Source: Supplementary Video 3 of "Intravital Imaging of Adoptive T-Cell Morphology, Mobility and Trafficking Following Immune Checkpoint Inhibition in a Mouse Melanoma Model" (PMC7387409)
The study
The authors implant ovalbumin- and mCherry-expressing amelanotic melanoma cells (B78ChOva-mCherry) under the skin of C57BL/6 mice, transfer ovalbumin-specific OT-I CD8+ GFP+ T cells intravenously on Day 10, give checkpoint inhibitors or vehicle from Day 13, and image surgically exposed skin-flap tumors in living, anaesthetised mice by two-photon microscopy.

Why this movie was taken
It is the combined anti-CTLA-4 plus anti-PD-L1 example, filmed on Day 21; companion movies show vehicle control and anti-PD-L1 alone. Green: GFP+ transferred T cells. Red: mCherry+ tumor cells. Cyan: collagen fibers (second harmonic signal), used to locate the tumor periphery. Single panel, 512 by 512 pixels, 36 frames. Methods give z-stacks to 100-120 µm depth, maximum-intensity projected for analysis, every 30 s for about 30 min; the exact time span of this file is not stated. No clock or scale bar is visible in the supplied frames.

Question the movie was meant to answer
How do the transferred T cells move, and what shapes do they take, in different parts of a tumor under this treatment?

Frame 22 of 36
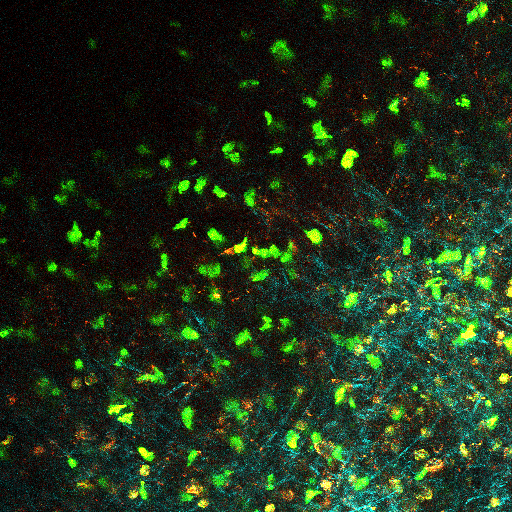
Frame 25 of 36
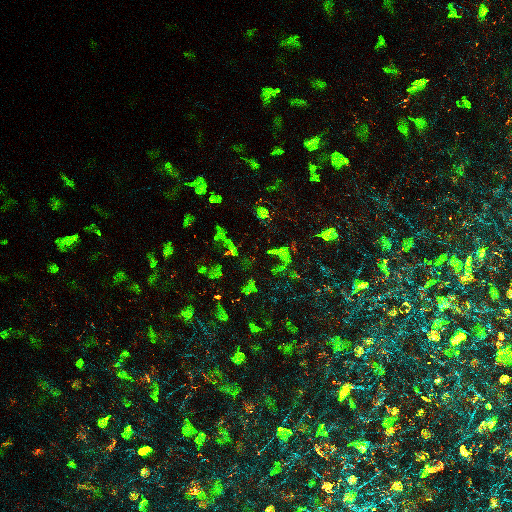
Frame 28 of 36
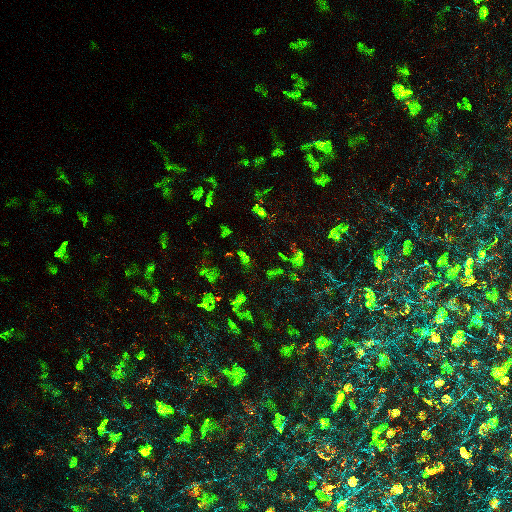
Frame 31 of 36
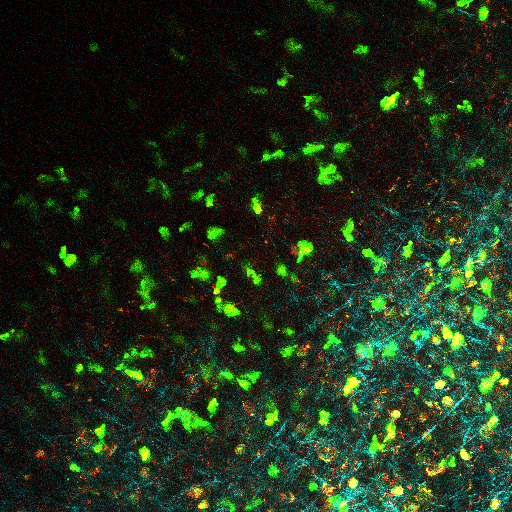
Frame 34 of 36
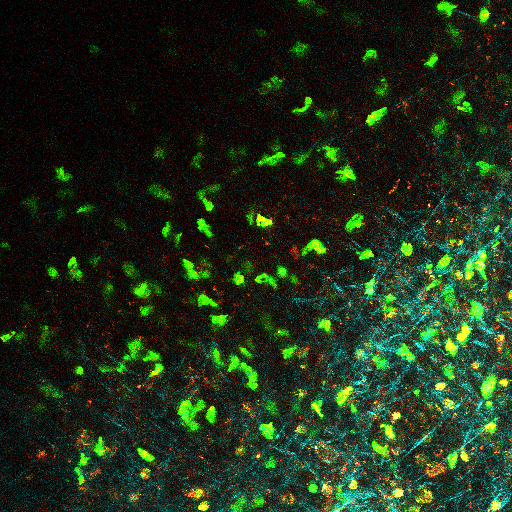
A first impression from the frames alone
A T cell settles on mCherry specks, the specks fade, and a cell at the same place becomes dual-bright and leaves with the signal. Seen: a T cell reaches a group of mCherry specks around frames 22-25 and shifts less than about one body width through roughly frame 31, while the specks around it become hard to find. From about frame 28 the body looks increasingly dual-bright, and by frames 34-36 it moves off with its mCherry signal. The notes describe the traveling dual-bright cell but do not link it to the earlier contact. Inference: the T cell may have stripped or taken up tumor membrane or fragments (trogocytosis), which is known for CD8 T cells in other systems. A different cell, such as a phagocyte carrying both labels, could have replaced it. Bleed-through from bright GFP, or specks lying just above or below the cell, could also mimic uptake. If real, it would be a long engagement that ends in transfer of material rather than visible death.

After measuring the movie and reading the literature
T cell brightens beside fading tumour-coloured specks
One T cell pauses beside fading red specks and then looks both red and green, but its green signal is saturated and rises at the same time, so this movie cannot show whether it took up tumour material.

This concerns one T cell in one movie. What cannot be tested comes first: the file is a projection with clipped green and no GFP-only control, so real mCherry in a bright T cell cannot be separated from GFP spill-over or from specks at another depth.

Seen: a green cell reaches a string of red specks at frames 24-25, stays within 6 px of one spot through frame 31, and walks off looking yellow. The speck share around it falls from about 0.11 in frames 21-22 to 0.002 in frame 36, while the surrounding ring hardly changes. Arrival is later than the first reader thought, red jumps on arrival, and a dim neighbour overlaps the cell in frames 28-33.

Evidence against uptake: red follows clipped green (r = 0.91), most post-contact frames lie within 1.6 SD of similarly clipped cells, and frame 36 is at expectation. Equally red T cells occur over nearly red-free background in both other movies. Specks begin to fade before contact, and neighbouring windows barely covered by T cells lose about 80% too. Collagen signal at the site also fell, which fits tissue or focus change.

Evidence for a real change: all 5 pre-contact frames are below expectation and 11 of 12 later frames above. A shift this large appears in 3 of 44 tracks, and this is the only one of 9 brightening tracks to show it. Across three movies such shifts occur in 6 of 41 tracks with specks alongside and 1 of 57 without; this was found after the fact, and projection overlap could cause it. Green edge steepness, a rough stand-in for hidden brightness, does not explain red among equally clipped cells. The site is also the most depleted of 50 overlapping windows. These weaken my first, firmer conclusion.

The source paper shows yellow T cells, including one labelled 'Attack' in Figure 4B, but does not measure red in T cells or describe uptake (all five figures viewed). CD8 trogocytosis is known. In a direct test OT-I cells took membrane-anchored but not detectably cytosolic fluorescent proteins; mCherry here follows P2A design and is expected to be soluble, which makes trogocytosis, though not debris uptake, less likely.

Verdict: the contact, dwell, local speck loss and apparent dual brightness are seen. Cause is untested. Spill-over plus projection is the likeliest account at about 60%, transfer about 14%. Nothing is claimed about T cells in general. Unclipped z-stacks, a GFP-only control and a membrane-anchored tumour label would decide it.

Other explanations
Specks lying above or below the cell: a likely part of frames 25-28, where specks touch the outline and red in dim-green edge pixels is at the 86th-99th percentile; about the 33rd-91st later. It does not easily explain frames 34-36, when few specks remain. Counted within the 60%.
Transfer of tumour material to the T cell (about 14%): for, the same place and order, the persistent shift (3 of 44 tracks), and the speck association in a check. Against, jump on arrival, return to expectation in frame 36, speck loss starting before contact and reaching neighbouring windows. T-cell cover does not predict more loss (r = +0.42 between cover and fraction kept, 50 overlapping windows), but the site is the most depleted of those windows (ratio 0.06), which is for. mCherry is separated by P2A, so expected to be soluble (inference); cytosolic proteins did not detectably transfer to OT-I cells by trogocytosis. That paper does not exclude engulfment of debris.
Replacement or overlap by a dual-labelled or autofluorescent cell (about 11%): for, overlap in frames 28-33; against, red is already high at 25 and no jump exceeds about one body.
T cell engaging a debris-bearing myeloid cell that then leaves or disperses (about 10%): explains local speck loss and dwell; no myeloid marker, untested.
Unresolved (about 5%).
Bleaching alone: the speck share in the wider window falls 0.0119 to 0.0083 (frames 20-36) against about 50-fold at the site, so it is not enough.

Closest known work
Nearest: PMC2806835 (passages opened): OT-I cells in vitro capture membrane-anchored fluorescent proteins, not detectably cytosolic ones. Same T cells; differs in targets, label and setting.
PMC7387409 (opened): same movie; yellow 'Attack' T cell as a still, no uptake claimed.
PMC4324967 (passages opened): human CTLs take melanoma membrane in vitro.
PMC9057587 (passages opened): CD8 TILs in B16-OVA and YUMMER melanoma gain myeloid markers from APCs; cytometry and ex vivo imaging, not one cell followed in vivo.
PMC4288781 (search abstract only, not opened): B16-OVA and OT-I two-photon imaging.
Left as new if real: following one T cell in a living tumour through contact and gain of soluble mCherry. That is not shown here.

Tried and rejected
Red matched to clipped fraction alone put frames 32-35 at the 96th-99th percentile; adding area and local background gave 3.5-13% of cell-frames above in those frames. Within-cell unevenness of red was high in frames 27 and 31-33 but not in 34-35: no lasting internal spot. Counting speck maxima was too noisy (site 8-21). Green edge steepness as a stand-in for hidden brightness failed within clipping classes of this movie. The positive control, a T cell overlapping specks near (215,295), scores 3.6-5.8 SD in frames 18-23, but at low clipping (0.10-0.19), so it does not prove sensitivity at 0.55-0.75. No repeated frames.

